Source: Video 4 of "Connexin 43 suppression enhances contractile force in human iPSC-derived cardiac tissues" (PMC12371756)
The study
The authors make cardiac tissues from cardiomyocytes derived from human induced pluripotent stem cells (line 201B7) seeded on fibrin gel. They use adeno-associated virus (AAV6) to raise or lower expression of GJA1, the gene for the gap junction protein connexin 43 (Cx43), and test what this does to contractile force and synchrony.

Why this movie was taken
It is the calcium recording of cardiomyocytes treated with AAV6-shGJA1, a short hairpin RNA against GJA1; a companion movie shows the scramble shRNA control. Green is taken to be the calcium indicator GCaMP, also delivered by AAV6 (brighter when calcium rises). Figure panels for these tissues also include a GFP channel, so some steady green could be GFP; this is unsure. Calcium imaging was done on day 42, counted from the start of differentiation; no electrical pacing is mentioned for it. Single panel; no clock or scale bar is visible, and frame interval and scale are not given in the main text.

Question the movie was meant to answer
How does intracellular calcium behave over time in neighbouring cardiomyocytes treated to reduce Cx43, and how do the cells' signals relate to one another?

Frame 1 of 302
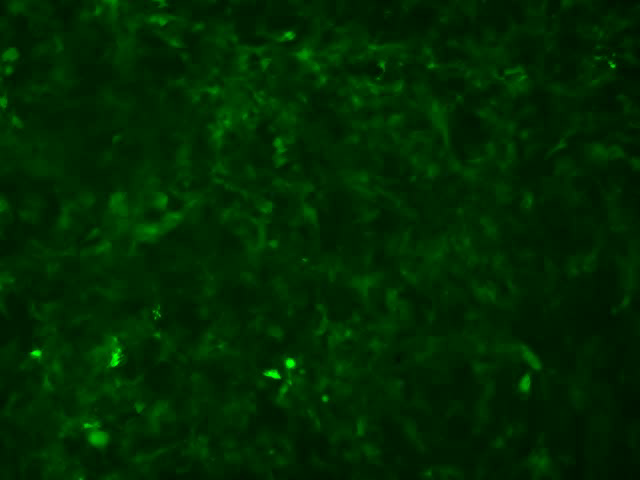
The tissue is a dense sheet of human iPSC-derived cardiomyocytes that carry GCaMP, so each cell's brightness should report its cytosolic calcium. In cardiomyocytes generally, an action potential opens L-type calcium channels, the entering calcium triggers ryanodine receptors to release more from the sarcoplasmic reticulum, and SERCA and the sodium-calcium exchanger then clear it so that the cell relaxes. Connexin 43 channels pass depolarising current between neighbours, letting one spontaneous pacemaker site fire the whole sheet almost together. Here the short hairpin should have reduced Cx43, so the movie tests whether neighbours still share one beat or drift into separate rhythms; residual Cx43 or other connexins could still hold them together.

At this moment most cells are dim, with only faint elongated and irregular bodies above the background, which fits a tissue largely at diastolic calcium, although a single frame cannot exclude low indicator expression. A few compact, rounded cells shine far more strongly than their neighbours. They may be calcium-overloaded or dying cells, cells that took up more virus, or cells with steady GFP; cells caught mid-transient are also possible. Only change over time will separate these, so synchrony cannot yet be judged.

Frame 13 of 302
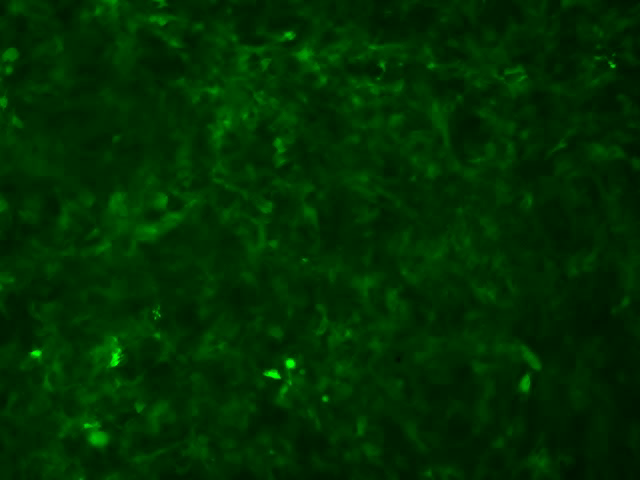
The cardiomyocytes rest in diastole for the first 11 frames, their GCaMP signal level and no cell flashing on its own, and then begin a calcium transient. The rise starts at frame 12 and reaches about a sixth of its eventual-looking beat size only slowly enough to be faint at frame 13, but it is already present in every part of the dim sheet. It is probably the foot of a shared transient, when L-type entry begins to trigger sarcoplasmic reticulum release.

The left side, most of all its upper part, gains slightly more of its signal than the right in these first two frames. That could be excitation arriving there first, by less than one frame, or cells with a faster early release. Next frames must show whether the rise continues, because a change in illumination could look similar.

The compact bright cells barely change, but most sit at or near the display ceiling, so they could hide a change. Steady GFP, high indicator load, or dying cells with sustained high calcium remain possible. A quiet stretch cannot by itself reveal how well the cells are coupled, but during it no neighbour fires independently as one might expect from strongly uncoupled pacemaking.

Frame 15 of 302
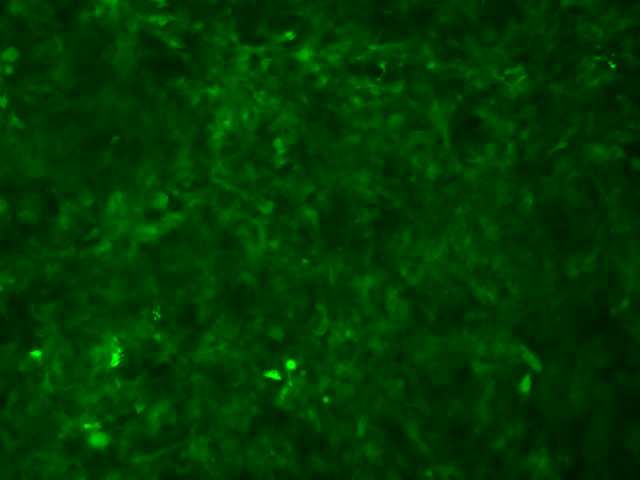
The cardiomyocytes are now in the upstroke of a shared calcium transient: GCaMP climbs steeply through frames 14 and 15, in every part of the dim sheet. This confirms the foot of a transient. Sarcoplasmic reticulum release, triggered by L-type entry, is probably now outpacing removal by SERCA and the exchanger.

The tissue also starts to shift within a frame or two of the calcium rise, most in the lower central region, and carries the compact bright cells with it. This is probably contraction beginning. In other iPSC-derived cardiomyocytes, contraction likewise starts only after the calcium rise has begun (PMC5754453). The compact cells scarcely brighten, but most are already close to the display ceiling, so their steadiness says little about their calcium.

Neighbours rise within the same few frames, so enough coupling probably remains to spread excitation despite the hairpin. The right margin looks dimmer because its whole signal is smaller; relative to its own size it rises almost as far as the rest. Lower indicator load or uneven illumination therefore explains it better than late activation. Blurred out-of-focus signal could still mask individual cells that lag.

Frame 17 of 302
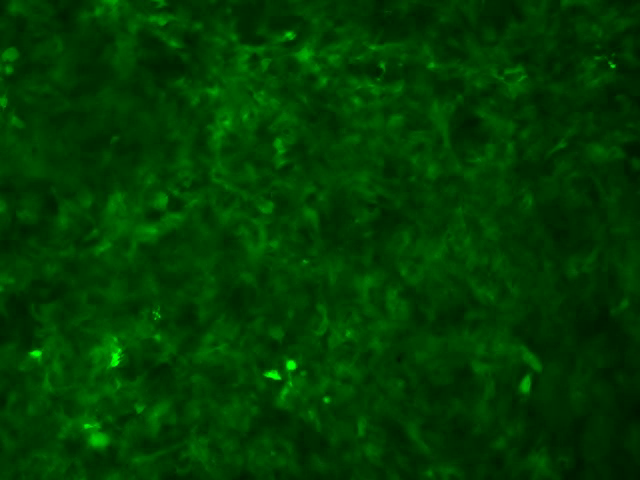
The cardiomyocytes are still in mid-upstroke of the shared transient, not near its top. GCaMP pauses at frame 16 and then makes another clear step at frame 17, across the whole sheet. Release from the sarcoplasmic reticulum and L-type entry are therefore probably still well ahead of SERCA and the exchanger. The single flat frame is more likely a video frame nearly repeated than a halt in release, because every region pauses at once.

The tissue keeps shifting as calcium rises, so contraction is probably building behind the transient.

Neighbouring cells climb together, with none visibly dropping out or firing separately, and no activation front crosses the sheet. This is compatible with residual coupling, but a gradual, blurred rise could conceal short conduction delays. The compact bright cells show no beat of their own; most are too close to the display ceiling to show one.

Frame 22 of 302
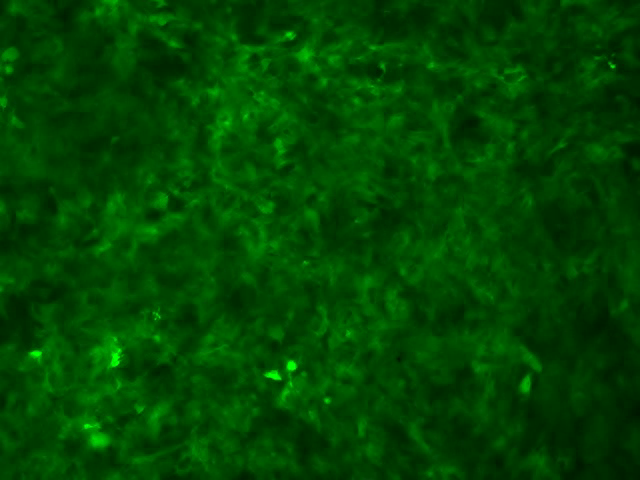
The cardiomyocytes are still gaining calcium, and their GCaMP signal rises in every frame from 18 to 22, in all regions. The steps are uneven but there is no plateau and no decline, so release and L-type entry probably still exceed removal by SERCA and the exchanger. The gain per frame is smaller than in the first frames of the upstroke, as expected when the sarcoplasmic reticulum empties and removal catches up. In iPSC-derived cardiomyocytes generally, missing T-tubules slow the spread of release into the cell interior and with it the upstroke (PMC5808345), although an unknown frame interval prevents judging the true speed here.

The cells of the upper-central cluster pass the midpoint of their rise about a frame after the tissue around the compact bright cells, probably because they release or report calcium more slowly; a conduction delay is also possible.

The tissue has moved almost as far as it has at any time so far, so contraction is well developed. Dim neighbours brighten together with no cell firing alone, so the hairpin has not visibly split this beat into independent rhythms. The right margin rises in proportion and is simply dimmer.

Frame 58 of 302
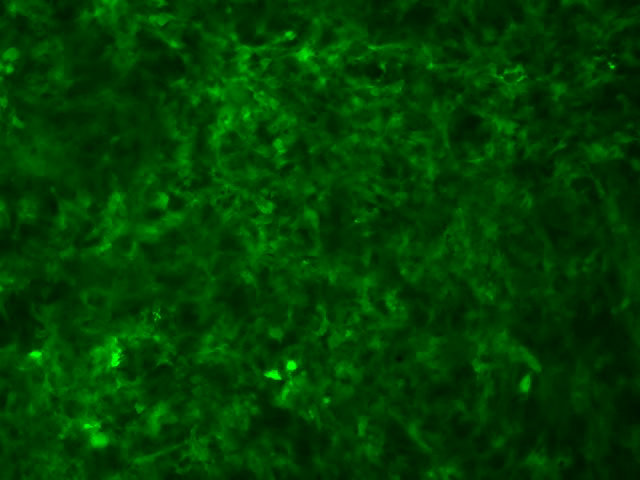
The cardiomyocytes pass the crest of their shared calcium transient at about frame 30-31, roughly 19 frames after onset, and then decay in two phases. At first GCaMP sinks slowly, and at about frame 55 some 70 per cent of the rise still remains; it then turns down more steeply. A slow shoulder is probably the plateau of the action potential, when continued L-type entry partly offsets SERCA and the sodium-calcium exchanger, and the downturn would follow repolarisation. Voltage is not recorded, so this is an inference; slow calcium dissociation from GCaMP would also stretch the early decline.

The tissue stays shifted through the shoulder, as expected of a sustained contraction, and only begins to move back toward its end.

The diffuse glow between cells fades more than the cells themselves, so individual bodies stand out, notably in the upper-central cluster. Those cells may recover later or simply carry more indicator; compression may exaggerate the detail.

Neighbours fade over the same period, with no cell re-firing alone. The right margin leads slightly into the steep phase. That still fits residual coupling, but one slow beat cannot show normal conduction.

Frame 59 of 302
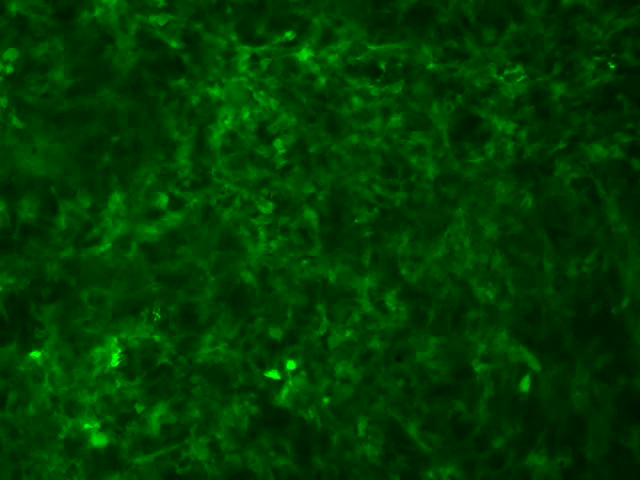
The cardiomyocytes enter the fast part of their calcium decay. In this one frame GCaMP loses about an eighth of the beat's amplitude, the largest single-frame fall of this transient so far, and loses it in all regions and in cell bodies as much as in the haze. SERCA and the sodium-calcium exchanger are probably now working against much less entry, as expected once the membrane repolarises. The size of the step is inflated because the frame before was nearly a repeat, so it holds more than one frame's loss, but the downturn itself had already begun a few frames earlier.

The tissue moves back toward its resting position in the same frame, so mechanical relaxation is probably starting together with the faster calcium removal. That agreement of brightness and movement argues for a real event over a compression artefact.

No cell re-fires and no group stays at its peak, so the turn into recovery is shared as well as the upstroke.

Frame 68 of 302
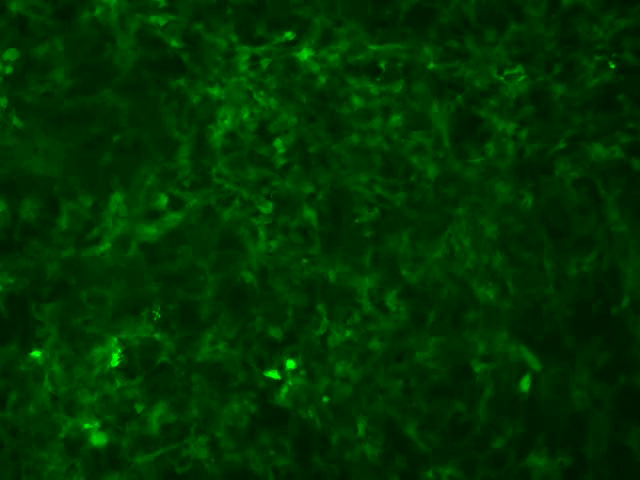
The cardiomyocytes clear calcium at their fastest sustained rate, and the sheet relaxes. Between frames 59 and 68 GCaMP falls from about half to about a quarter of the beat's amplitude, more than twice as fast per frame as on the earlier shoulder. SERCA and the sodium-calcium exchanger are probably outpacing a much reduced entry and release. The tissue returns most of the way to its resting position over the same frames, as expected if falling calcium lets the myofilaments relax.

Recovery is not perfectly uniform. The tissue around the compact bright cells and other parts of the left side reach half-decay about 3-4 frames after the right margin, and they lose the most signal now. Their calcium or action potential may last longer, although more overlapping cells or a focus shift during movement could contribute. The upper-central cells dim too while staying brighter than their neighbours, perhaps because they carry more indicator or steady GFP.

No cell re-fires. Most compact bright cells are near the display ceiling, so they cannot be used to rule out fading illumination; the movement back to rest is the better sign that this is a beat ending.

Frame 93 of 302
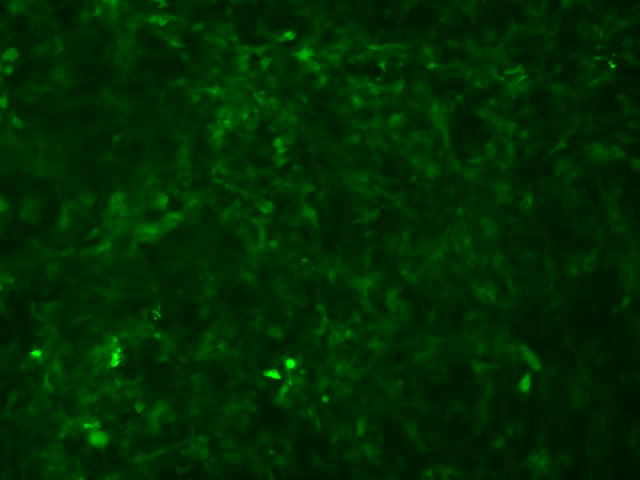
The cardiomyocytes are finishing calcium removal and settling toward diastole. GCaMP falls quickly until about frame 73, by which time about four fifths of the rise is gone, and then declines ever more slowly through frame 93. A decline that slows in this way is expected as SERCA and the sodium-calcium exchanger bring cytosolic calcium close to rest, where the remaining leak and entry balance removal. Slow calcium release from GCaMP probably lengthens the tail too. The tissue returns almost to its resting position, so mechanical relaxation is essentially complete.

The loss is seen across the sheet. The upper-central cluster and the elongated cells at left-centre dim along with their neighbours but stay brighter as the signal flattens. This favours greater indicator load or steady GFP over late recovery, although raised resting calcium remains possible.

No cell or patch stays at its peak or fires again, so the decay, like the rise, is broadly shared. That fits residual coupling despite the hairpin, but slow, blurred signals could hide modest differences in timing.

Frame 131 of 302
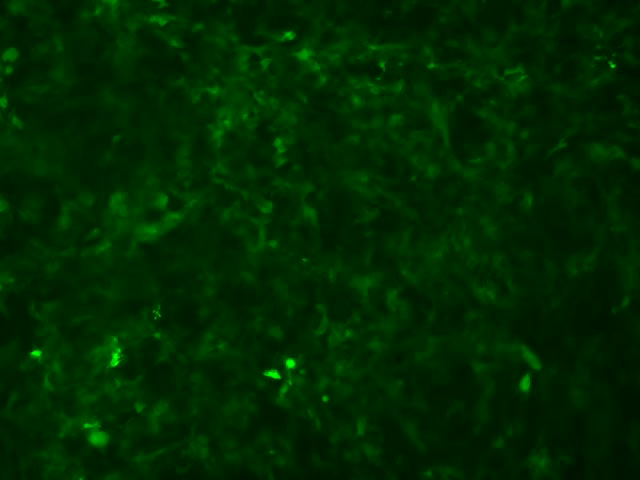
The cardiomyocytes have settled into diastole, and the sheet rests between beats. GCaMP drifts only slightly lower, in cell bodies and in the haze, and the tissue stays still. Resting leak and entry are probably almost matched by SERCA and the sodium-calcium exchanger. The remaining fade could be the last of the calcium decay, but the signal ends slightly below its level before the first beat, so slight photobleaching probably contributes.

In iPSC-derived cardiomyocytes generally, the funny current and exchanger current slowly depolarise the membrane during this pause, but calcium imaging cannot show that directly. No cell or patch starts a transient of its own, although a strongly uncoupled sheet might be expected to contain pacemaking cells firing out of turn. Their silence is compatible with residual coupling, but many cells may simply lack automaticity, and weak signals could be lost in the blur. The upper-central cells stay brighter at rest, further favouring higher indicator load or steady GFP over delayed recovery.

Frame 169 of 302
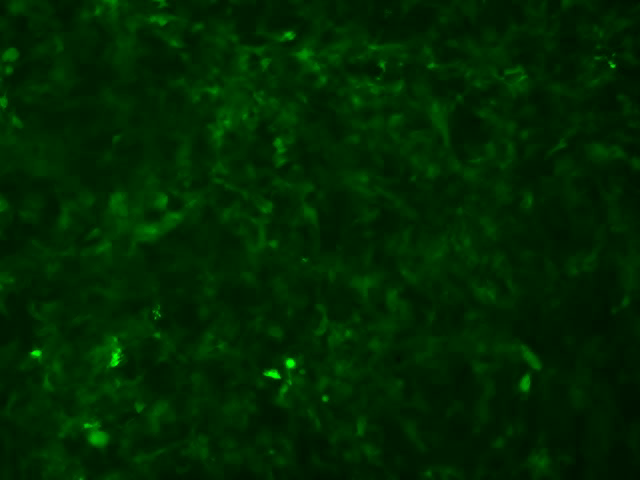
The cardiomyocytes stay in diastole, and the sheet's next beat has not begun. GCaMP signal shows no rise in any cell or patch, only a very slight further dimming of the upper-central and central tissue. By now this is probably more a matter of slight photobleaching or compression than of continuing calcium removal, though a slow tail of decay cannot be excluded.

The pause is long relative to the transient: the rise began around frame 13, so at least about 155 frames separate it from any following upstroke. The spontaneous pacemaker cells are therefore probably depolarising slowly, but the unknown frame interval prevents a rate estimate. Neither a local calcium wave nor an out-of-turn transient is visible during this rest, so there is no sign of overt spontaneous release or competing rhythms. Silence does not measure coupling, however; whether the same neighbours rise together at the next beat remains the better test of the knockdown's effect.

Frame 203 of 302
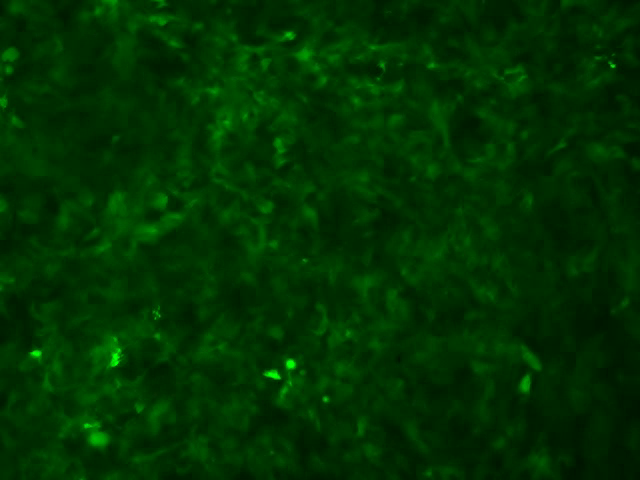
The cardiomyocytes fire a second shared calcium transient, ending their long diastole. GCaMP stays flat through frame 200, starts up at frame 201, and by frame 203 has brightened across the whole dim sheet, with the largest absolute gain among the cells around the compact bright ones. A pacemaker site has probably reached threshold, with L-type entry again triggering sarcoplasmic reticulum release faster than SERCA and the exchanger can remove calcium. The tissue begins to shift again by frame 203, just behind the calcium rise.

The first rise began at frame 12, so the beats lie about 189 frames apart. The left side, especially its upper part, again gains a slightly larger share of its signal in the first frames, by a lead of about half a frame. Repeating on both beats, this could be a consistent entry point for excitation, but faster early release in those cells would look the same. The right side rises by almost the same proportion, so it is participating and simply dimmer.

No separate rhythm has emerged during the pause. This strengthens the case that enough coupling remains, through residual Cx43 or other connexins, to share a beat.

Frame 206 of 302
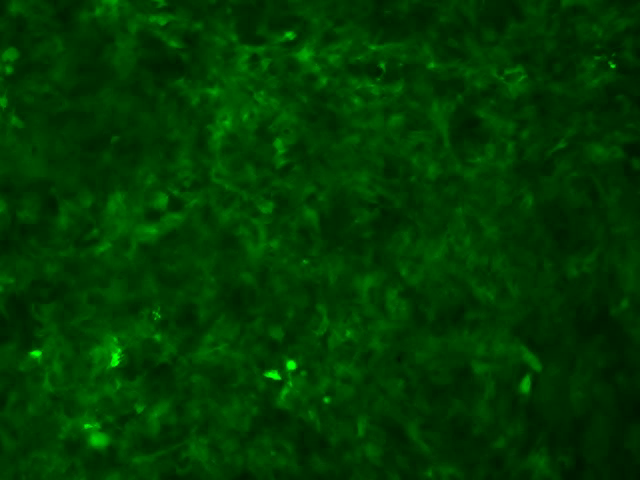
The cardiomyocytes are in the steep upstroke of their second shared transient, with sarcoplasmic reticulum release and L-type entry probably continuing to outpace SERCA and the exchanger. GCaMP rises in every one of frames 204 to 206 and passes half of its full first-beat size, in all regions in similar proportion. The right margin gains less in absolute signal but keeps pace relative to its own range.

No cell or patch falls while its neighbours rise, and no front is resolved. The second upstroke therefore repeats the broad recruitment of the first, as expected if residual coupling still carries excitation, though blur could hide cell-to-cell delays.

The tissue shifts further as calcium rises, most in the lower central region, and carries the compact bright cells with it. This is probably contraction developing, and it would move those cells whether or not they beat themselves.

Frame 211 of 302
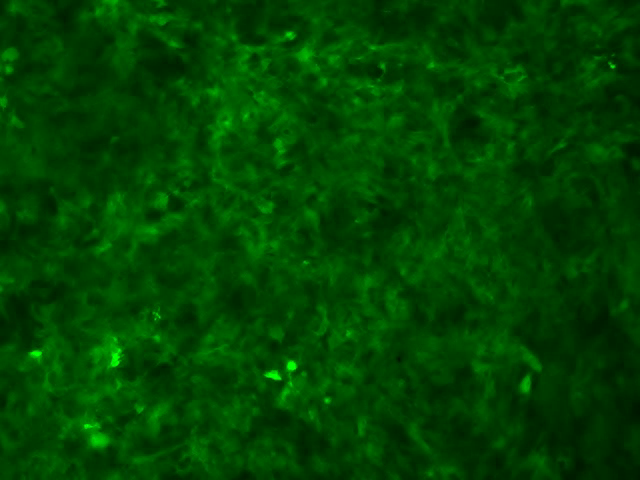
The cardiomyocytes keep gaining calcium in their second shared transient, so release and L-type entry probably still exceed removal by SERCA and the exchanger. GCaMP rises in every frame from 207 to 211, in both the haze and the cell bodies, and by 211 it has covered about four fifths of the first beat's range. The upper-central cluster passes the midpoint of its rise about a frame after the tissue around the compact bright cells. It lagged by the same amount on the first beat, so these cells probably have a consistently slower upstroke or are reached slightly later; uneven indicator load alone would change size more than timing.

Within the upper-central cluster, neighbours brighten over the same frames and none stays behind or falls early. The cells that stayed bright at rest gain signal too, so at least some probably report calcium rather than only steady GFP, although overlying haze may contribute. The tissue continues to shift as contraction develops. Recruitment remains shared, compatible with residual coupling.

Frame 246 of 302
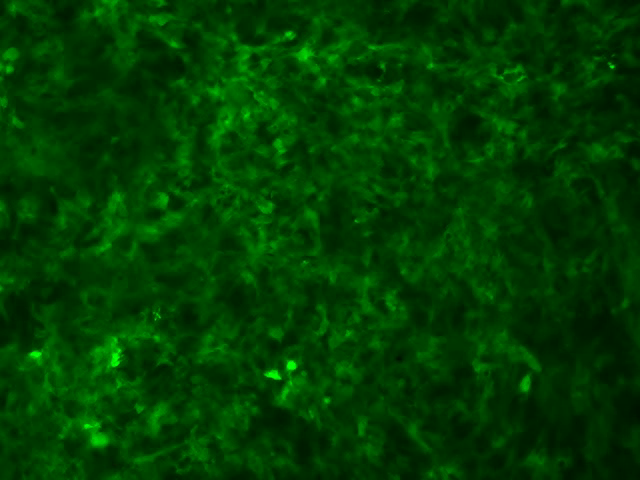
The cardiomyocytes pass the crest of their second shared calcium transient at about frames 218-220 and move along a slow shoulder of decay. GCaMP sinks gradually to about frame 244, with about 70 per cent of the rise remaining, and then starts to fall faster. As on the first beat, the shoulder is probably the action potential plateau, when L-type entry partly offsets SERCA and the sodium-calcium exchanger. The tissue stays shifted for most of it, as expected of a held contraction, while the haze between cells thins and individual bodies stand out.

The course closely repeats the first beat: in both, the sheet crests 18-19 frames after onset and leaves the shoulder about 43-44 frames after it. The crest is about 3 per cent lower in raw signal, but so is the resting level beneath it by slightly more, so photobleaching explains this better than weaker release. Such reproducible rise and decay suggests that the same calcium-handling machinery is recruited each time.

Neighbours brighten and dim over the same frames, and none re-fires. Two matching beats strengthen the case for residual coupling, but this movie alone cannot show whether the knockdown slowed conduction.

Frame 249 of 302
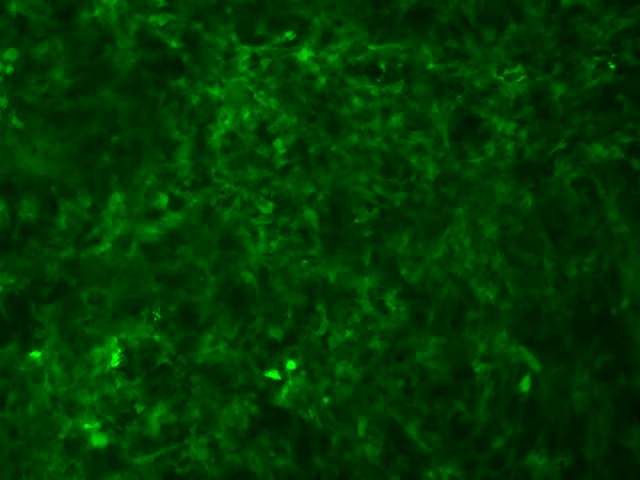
The cardiomyocytes turn into the fast part of their second calcium decay. GCaMP holds through frame 247 and then drops at both 248 and 249, losing about 15 per cent of the beat's amplitude in two frames, in cell bodies as much as in the haze and in every region. SERCA and the sodium-calcium exchanger are probably now opposed by much less calcium entry, as expected on repolarisation. The flat frame is nearly a repeat of the one before, so it concentrates the loss that follows, but the same downturn came at the same delay after onset on the first beat, which makes compression alone an unlikely cause.

The tissue moves back toward rest in these frames too, so mechanical relaxation is probably beginning with the faster calcium removal.

Neighbours in the upper-central cluster dim together, and none stays at its peak or re-fires. The onset of recovery is therefore shared, as recruitment was.

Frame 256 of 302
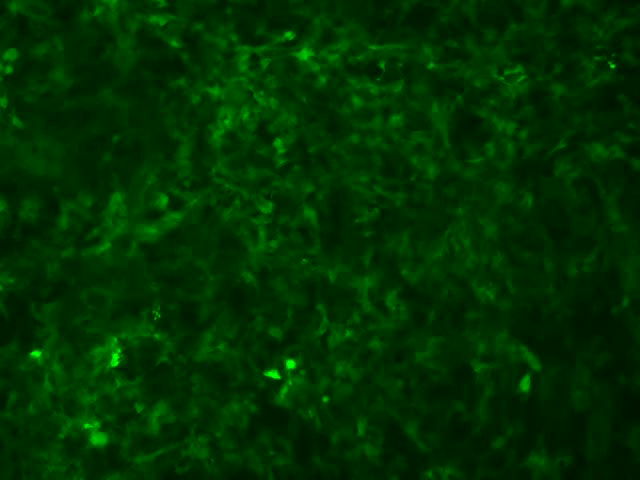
The cardiomyocytes clear calcium quickly from their second shared transient, and the sheet relaxes. Between frames 249 and 256 GCaMP falls from nearly half to about a quarter of the beat's amplitude, in all regions, with the largest loss around the compact bright cells. SERCA and the sodium-calcium exchanger are probably well ahead of leak and entry. The tissue returns most of the way to its resting position over the same frames.

The first beat fell through the same range about 47-56 frames after onset, as this one does. Its regional order also repeats: the right margin reached half-decay first, and much of the left side and the upper-central cluster about 3-4 frames later. Those cells may have longer transients or later repolarisation; thicker tissue or movement through focus could contribute. The difference is small beside the whole transient, so it is a spread in recovery and not a separate rhythm.

No neighbour re-fires or stays at its peak, which still fits shared recovery.

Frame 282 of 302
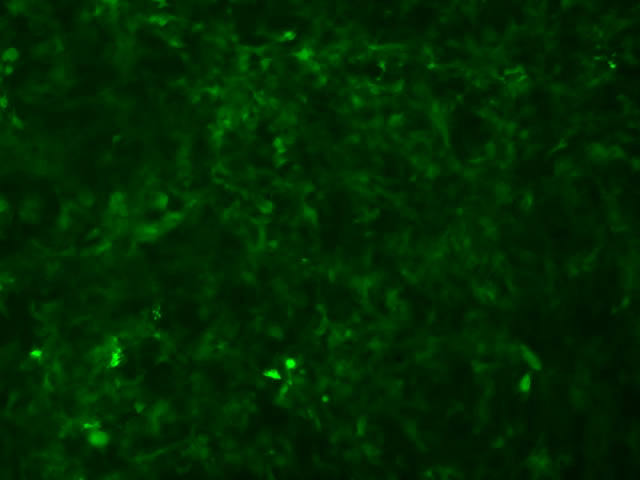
The cardiomyocytes bring their second shared calcium transient close to its end and settle toward diastole. GCaMP falls quickly until about frame 265, then declines ever more slowly through frame 282, in all regions and most around the compact bright cells. SERCA and the sodium-calcium exchanger are probably approaching balance with resting leak and entry, while slow calcium release from GCaMP may stretch the tail. The tissue is almost back at its resting position, so relaxation is nearly complete.

The first decay flattened about 61 frames after onset, and this one does so after about 64, so recovery as well as recruitment repeats from beat to beat. The elongated left-centre cells and upper-central cluster again stay brighter at rest, as expected from higher indicator load or some steady GFP.

No neighbour remains at its peak or re-fires, which still fits residual coupling, although blur could conceal modest recovery differences.

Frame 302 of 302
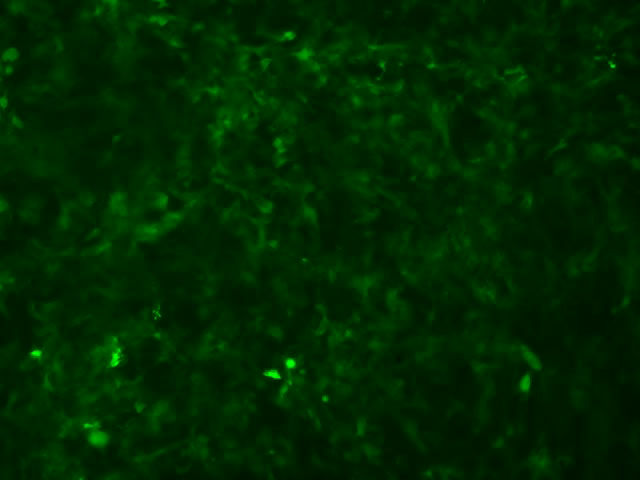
The cardiomyocytes finish the movie in diastole, with resting leak and entry probably almost balanced by SERCA and the sodium-calcium exchanger. GCaMP drifts only slightly lower from frame 282 to 302, in cell bodies as well as in the haze, and the tissue lies still at its resting position. The first beat ended in the same slow drift. The signal now is about 4 per cent below its value at the same delay after the first beat, so photobleaching probably adds to the last of the calcium decay.

No cell or patch fires out of turn. The absence of a third beat is not a failure of pacing: at the earlier spacing of 189 frames it would fall near frame 390, and a single interval cannot show whether the rhythm is regular.

Across both beats, neighbours rose and recovered together apart from a lead of about half a frame on the left at onset and a spread of 3-4 frames in half-decay. The hairpin therefore did not visibly split this field into independent rhythms. Residual Cx43 or other connexins probably suffice for that. In other iPSC-derived monolayers with about three quarters of their Cx43 lost and reduced sodium channels, conduction slowed to about half but a wavefront still crossed (PMC11381919), so slowed conduction cannot be excluded here.

